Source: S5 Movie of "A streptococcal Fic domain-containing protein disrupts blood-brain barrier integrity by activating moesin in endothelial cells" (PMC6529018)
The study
The authors study BifA, a Fic domain-containing protein of this meningitis-causing bacterium. They add purified BifA, or a version with a single substitution in the Fic domain (H247A), to cultured human brain microvascular endothelial cells (hBMECs), a tissue culture model of the blood-brain barrier, and examine the cell layer.

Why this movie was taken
It is one of two mock controls in a set of six live-imaging movies. hBMECs were grown for 7–9 days to a confluent monolayer, then given DMEM medium only, with no BifA protein. Single grey-scale panel, no fluorescent marker described; 20×/0.50 objective, 37°C, 5% CO2. Scale bar 50 µm. The red number at top left is time, in minutes according to the caption, running from 0 to 334. The methods give one image every 30 s for 300 min, which does not match exactly, so the interval between movie frames is uncertain (about 1.9 min if the clock is right).

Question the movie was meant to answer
What do cell shape and the contacts between neighbouring cells look like over several hours in a monolayer given medium alone?

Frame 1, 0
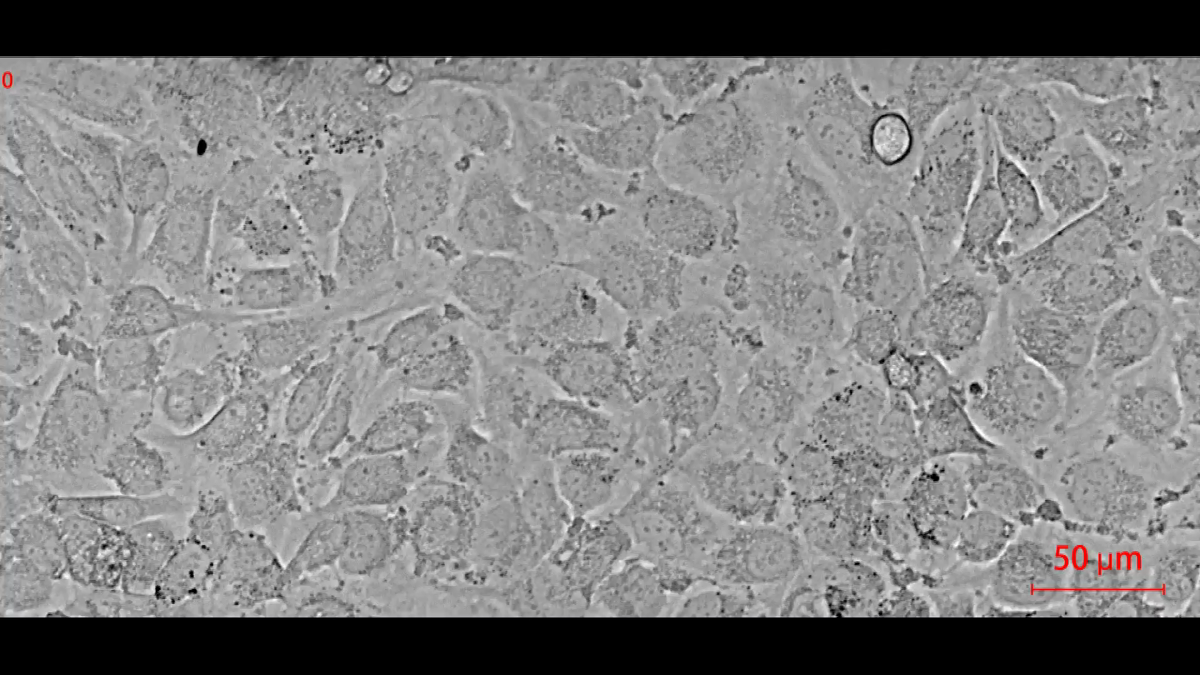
These human brain microvascular endothelial cells form a one-cell-thick sheet that models the lining of brain capillaries. In such endothelium, tight junctions (claudin-5, occludin, ZO-1) seal the gaps between cells, and VE-cadherin adherens junctions couple neighbours to each other's actin. Myosin pulls on that actin, so the barrier depends on adhesion balancing contractile tension, which RhoA-family GTPases help set. Fic domains typically modify target proteins, often by attaching AMP, and some bacterial Fic proteins disable Rho GTPases this way (VopS of Vibrio, PMC4177925). The set of movies asks whether BifA disturbs this balance; here the cells receive only medium, giving the baseline for cell shape and contacts.

At the start, the sheet is essentially confluent and well spread. Most cells lie flat, with an oval nucleus, visible nucleoli and granular organelles packed around it, while their thin outer cytoplasm reaches the neighbours without obvious wide gaps. Shapes range from polygonal to spindle-like, and bright edges mark some borders, probably where cell thickness changes steeply or cells overlap. A few cells carry coarse dark granules, perhaps lysosomes or lipid droplets. One large round, refractile cell, beside the narrow spindle cells, has lost its spread shape, either for division or because it is detaching or dying; a much smaller granular cell below them is also bright and compact. Without a label, contrast reports thickness and refractive index, so junction proteins and tightness cannot be judged directly.

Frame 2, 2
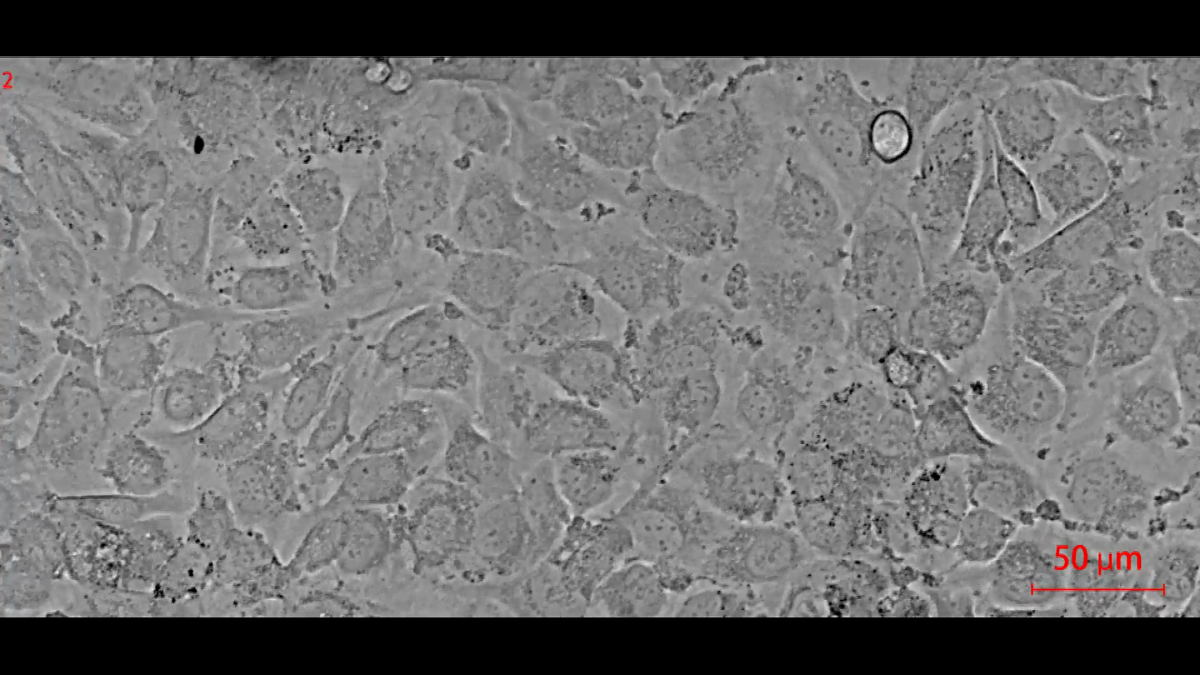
The monolayer holds its shape over these two minutes. Cells keep their outlines, neighbours and borders, including the cell whose long, tapering process runs across the sheet and the narrow-stalked cell near it, and no gap opens between cells. That fits adhesion and contractile tension staying in balance, although two minutes is short for endothelial cells: in other cultures, rearranging contacts or migrating one cell length usually takes tens of minutes to hours.

Within cells, the fine granules around the nuclei change their pattern slightly, probably from organelle transport along microtubules, but single granules cannot be followed at this interval. Some nuclear outlines look crisper, which a small focus change could explain. The round, refractile cell stays round and in place, showing neither a cleavage furrow nor blebs, so division and detachment or death both remain possible.

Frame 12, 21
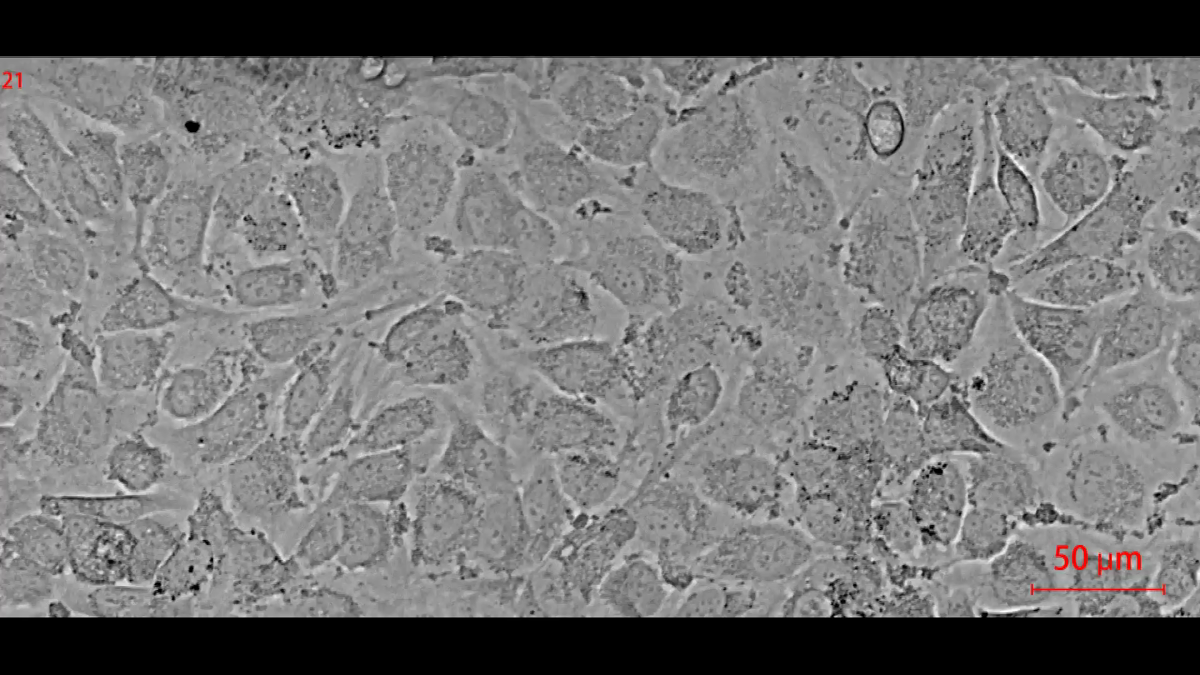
The sheet remodels locally while staying continuous, as cells at one multicellular meeting point, below the narrow spindle cell, draw together. Two small dark bodies there come together by about clock 11, and from then to clock 21 surrounding cell edges converge on the resulting clump like spokes. The large cell below tapers up to it, and its border with the neighbour straightens. Straight edges aimed at one point suggest tension, probably actomyosin pulling through adhesions on a shared anchor; the clump may be debris or a cell remnant gathered by the cells. Contrast varies between frames, so border brightness alone is weak evidence, but the new geometry persists.

Elsewhere, the cell with the long process becomes more triangular, with a corner reaching toward the narrow-stalked cell. No clear gap opens, so untreated contacts can shift within about 20 minutes without the sheet visibly parting. The refractile cell turns slightly oval, still without furrow or blebs, leaving its fate open.

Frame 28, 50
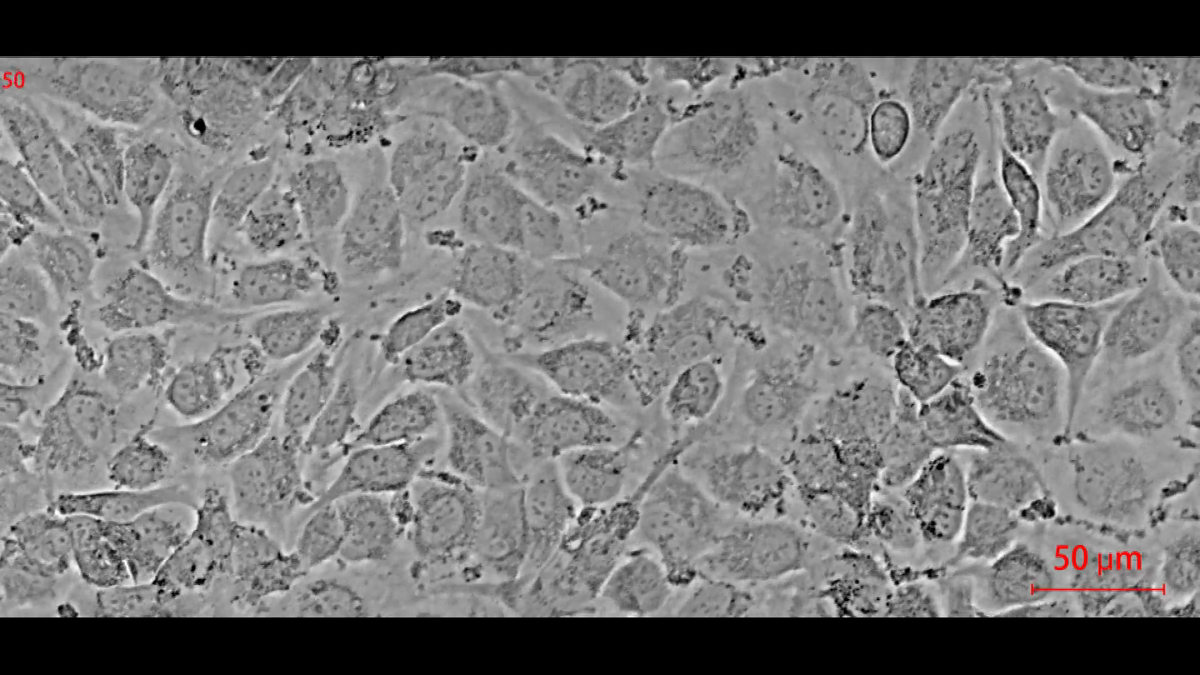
The cells around the clump keep pulling, and the three-cornered one beside it now changes most. Over about half an hour its body narrows and darkens as its edges turn concave, while its lower corner draws out into a thin tail some 10 µm longer, ending at a small dark body. Inward-curving edges between fixed corners suggest actomyosin contracting while a few adhesions hold; the lengthening tail could reflect either active extension or stretching as the body shortens. A darker body would fit a thicker cell, although contrast rises across much of the field.

Similar tapering elsewhere suggests that reshaping is not unique to this site: near the middle of the sheet, a cell becomes a slim spindle distinct from its lower neighbour. Bright seams sharpen between several cells, and a fine bright line in the lower-left cluster, present from the start, becomes a clearer slit, but steep edges look much like small gaps here. The sheet therefore looks less uniformly flat without BifA, with no proven wide breach.

The refractile cell loses much of its brightness and draws its lower end to a point by about clock 35. It is probably flattening again from one anchored end, which makes division or early death less likely.

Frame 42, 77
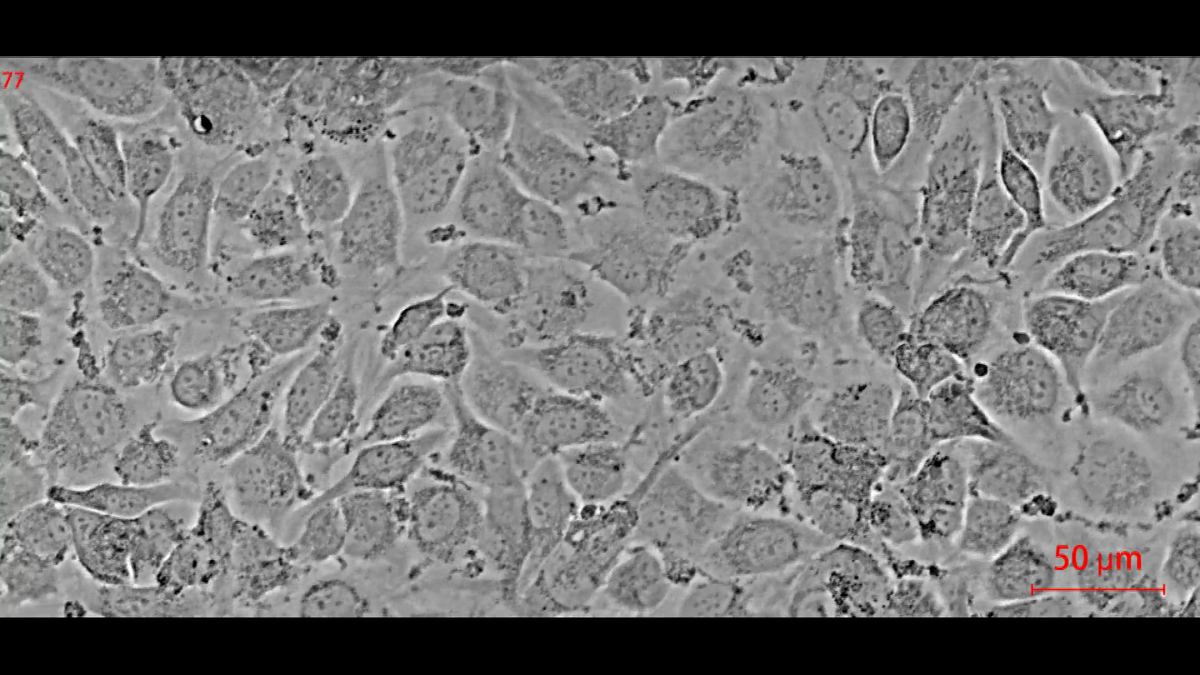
The three-cornered cell now gives up its stretched shape. Its lower tail holds until about clock 60, then shortens by roughly 15 µm by clock 73 and stops, gathering small dark bodies at its tip. This favours a tail under tension whose end adhesions loosened while actomyosin kept pulling, as in rear retraction of migrating cells, although adhesion turnover is not visible here.

The clump at the old meeting point leaves in the same period, sliding about 15 µm along the border between this cell and its large neighbour, at around 1 µm/min. It is therefore not the fixed anchor I suggested earlier; cell surfaces probably carry it. The spokes dissolve as the large cell loses its peak, and thin cytoplasm probably still covers the vacated space, since no clear hole appears.

Elsewhere, the mid-sheet spindle and its lower neighbour become more curved and drawn out. The formerly refractile cell keeps its pointed lower end and loses its bright interior entirely, which fits continued flattening. Left of the mid-sheet pair, another cell does the opposite: flat at the start, it draws its cytoplasm in around its nucleus and becomes a compact disc, its nucleoli still visible.

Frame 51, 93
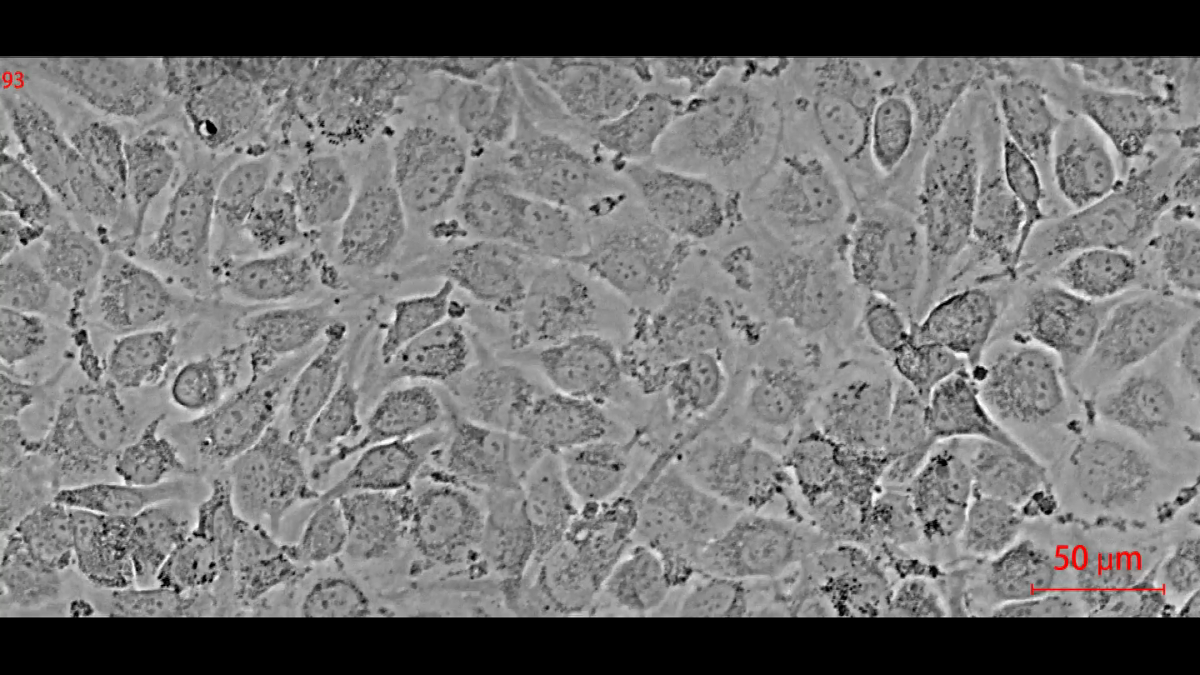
The sheet now contracts in one place while it relaxes in another, so reshaping without BifA is partly reversible. The slim mid-sheet spindle widens into a paler, angular cell, mostly between clock 86 and 93, while one corner stays at its dark body. That suggests lower contractility or renewed spreading from a retained adhesion.

Left of the former meeting point, a small knot of cells tightens. Its upper cell tapers inward, and a lower cell shows a longer, straight process reaching toward dark bodies at its far end. The narrow spindle's kinked tail also becomes thin and straight, as expected for a process under tension. The three-cornered cell's tail fades from a more compact body, leaving the small dark bodies behind, which fits further rear release.

The formerly refractile cell stays dull, with its pointed lower end, as expected for a cell that has partly flattened. The disc-shaped cell left of the mid-sheet pair keeps rounding and gains a darker rim. The lower-left slit does not clearly widen, and no broad gap opens, although thin cytoplasm is hard to distinguish from bare substrate.

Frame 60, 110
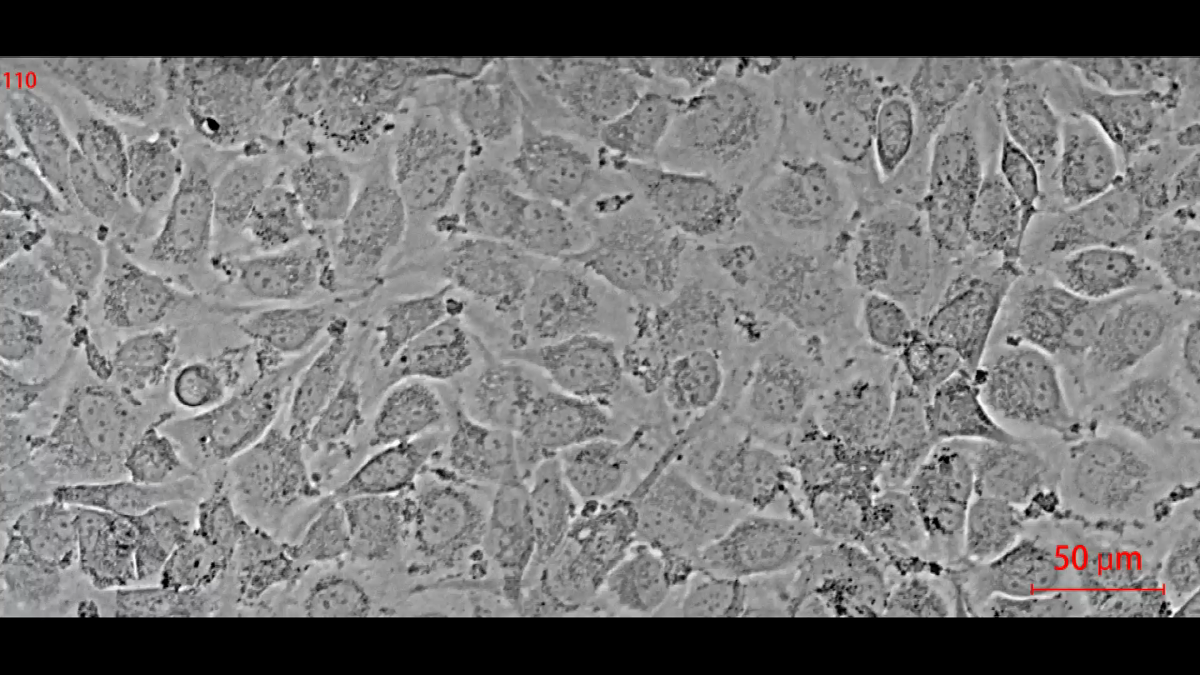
The tight knot of cells now redistributes its pull: one member lets go of a distant attachment while another gains a new one. The lower cell's long process still reaches toward its dark bodies around clock 99, then thins and shortens to a blunt corner by about clock 108, leaving the bodies behind. This repeats the stretch-then-release seen in the three-cornered cell, probably through loss of end adhesions under actomyosin pull.

Over the same minutes the upper cell stops tapering inward and extends about 10 µm toward the tip of the narrow spindle's tail, arriving near it by about clock 101. Its outer border then straightens, which suggests a tension-bearing edge, though contact with that tail cannot be proven. The small cell between them becomes paler and rounder, consistent with flattening.

The mid-sheet pair continues to relax. The cell to its left is now nearly circular, with a strong dark rim but visible nucleoli, so it is thickening while its nucleus still looks like interphase. The formerly refractile cell stays a dull, pointed oval. No clear breach opens.

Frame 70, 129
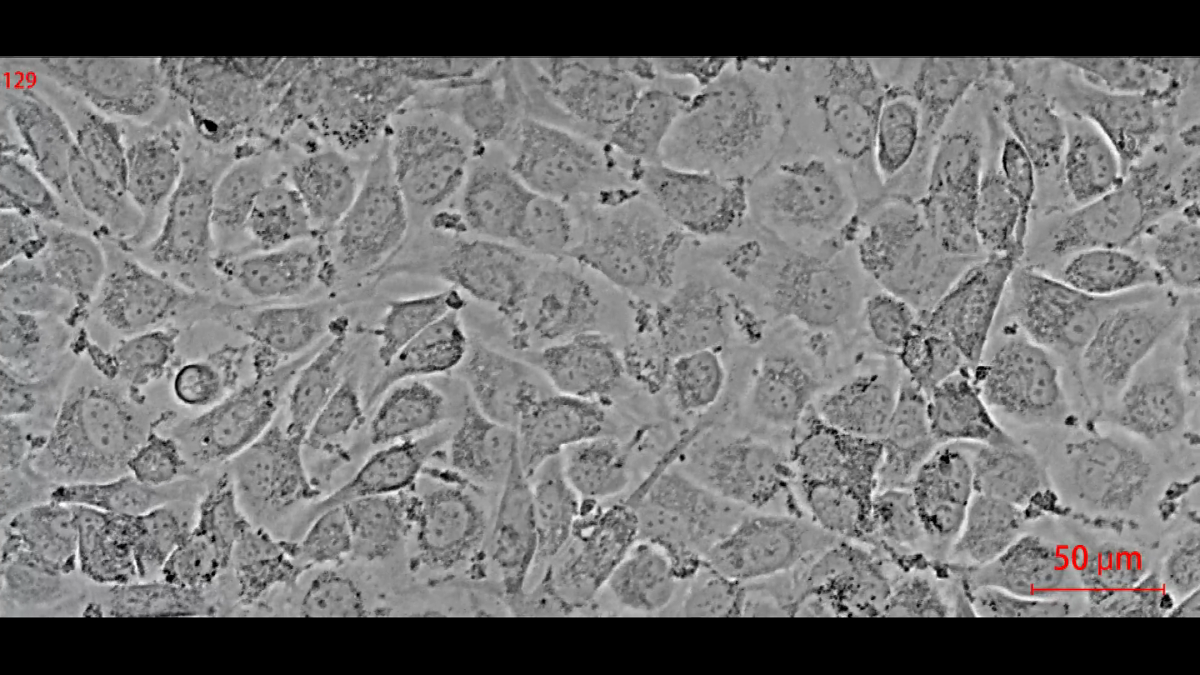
Contraction now returns to cells that had relaxed, so this untreated sheet seems to cycle between pulling and spreading. The mid-sheet pair reverses its relaxation: one corner still holds at the dark body while the upper border curves inward, the lower cell darkens and a bright seam sharpens between them, mostly after clock 116. A retained adhesion under renewed actomyosin pull would explain that shape. The granule-rich cell in the lower right part of the sheet also draws in its edges.

In the knot, the small middle cell darkens and narrows, undoing its apparent flattening. The upper cell's tip and the spindle's tail now form a nearly continuous straight line, strengthening the case for a mechanical link, though not proving a junction.

The round cell left of the mid-sheet pair thickens further: its nucleoli are visible until about clock 118, then bright wavy strands fill its interior by clock 125. Mitotic entry would fit, but a thick, folded cell could look similar. Below it, a small cell compacts, leaving a thin process behind. The formerly refractile cell stays a pointed, partly flattened oval, undivided. No definite breach opens.

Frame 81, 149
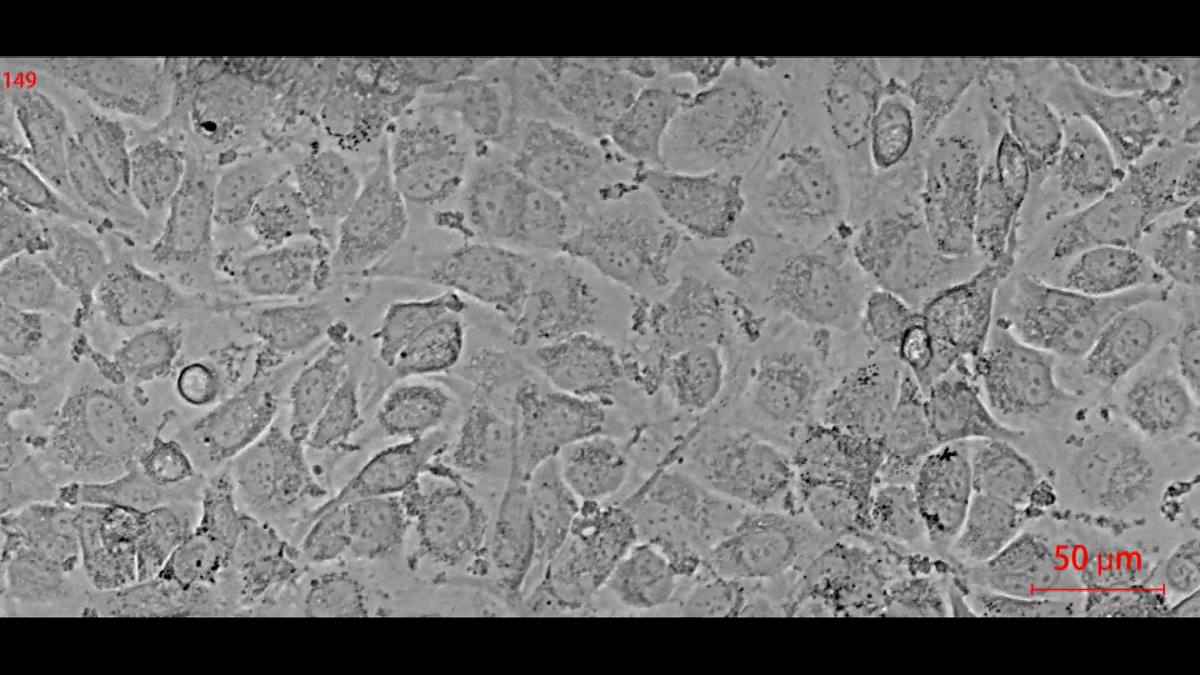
Two small cells now lose much of their spread shape, so contraction here goes beyond pulling in edges. In the knot, the small middle cell compacts into an oval with a dark rim and bright centre, already outlined by clock 133 and most refractile by clock 149. The small cell below the round one, left of the mid-sheet pair, rounds similarly, shifting about 5 µm toward the right. Cortical actomyosin tension outweighing adhesion would thicken cells this way. Mitotic entry, early death or extrusion by neighbours are all possible; neither cell shows a furrow or blebs. Focus may exaggerate the brightness, since other thick cells brighten too, but the outlines also change.

The round cell itself becomes fully refractile, a bright disc about 12 µm across within a dark rim, without a chromosome band or furrow.

The mid-sheet pair stays contracted, its lower end blunting while one corner holds at the dark body. Its bright seam fades after clock 142, which could mean closer apposition or just focus. In the lower right, a second cell now stands out beside its rounded neighbour, so contraction may be spreading there. No wide breach opens.

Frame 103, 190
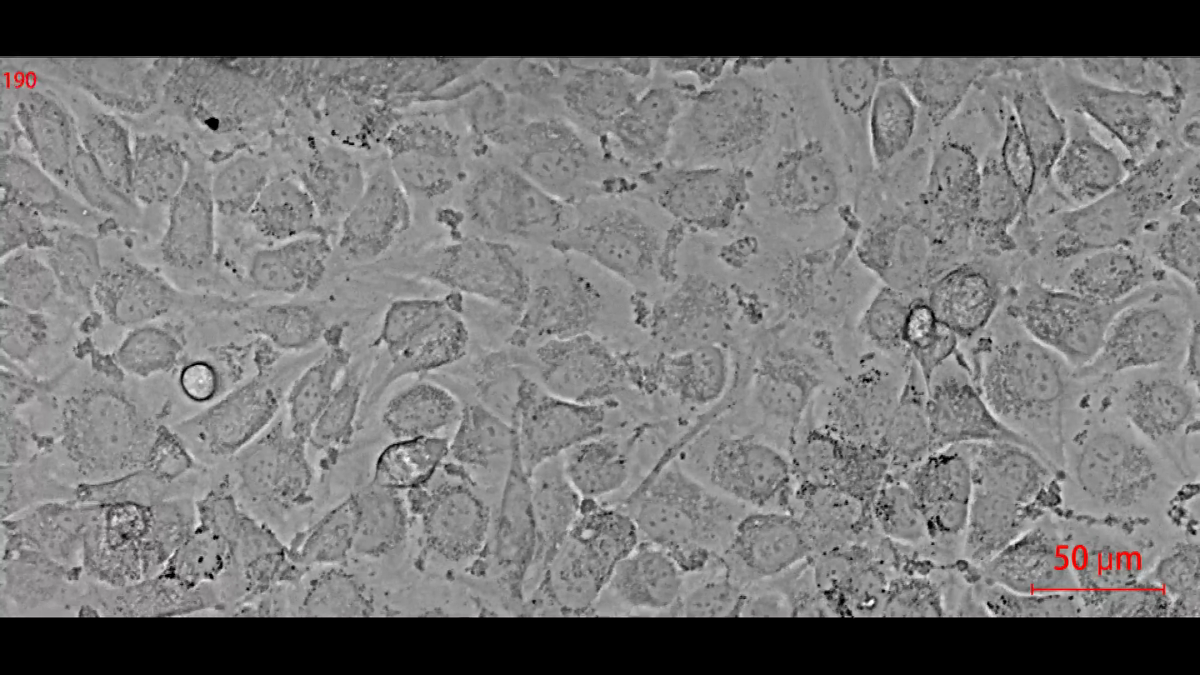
The sheet now rearranges its tension-bearing contacts. In the knot, the straight outer edge of the upper cell persists until about clock 177, then disappears by clock 190 together with the spindle tail's line toward it, and the cell becomes nearly circular. Loss of a loaded attachment would let cortical actomyosin round it, although rounding seems to have begun earlier. Just below, another cell extends a process about 20 µm, mostly from clock 162 to 183, possibly along its neighbour's edge.

A spindle cell below the mid-sheet pair loses its long tail and becomes thick and refractile around clock 177. Mitotic entry or early death could explain this; no furrow is visible. By contrast, the small cell below the round one, left of the mid-sheet pair, becomes paler and broader again, so its earlier rounding may have been transient contraction. The lower-right neighbours also look flatter, weakening my suggestion of spreading contraction there.

The knot's small middle cell and the round cell left of the mid-sheet pair stay bright and undivided. No wide breach is evident.

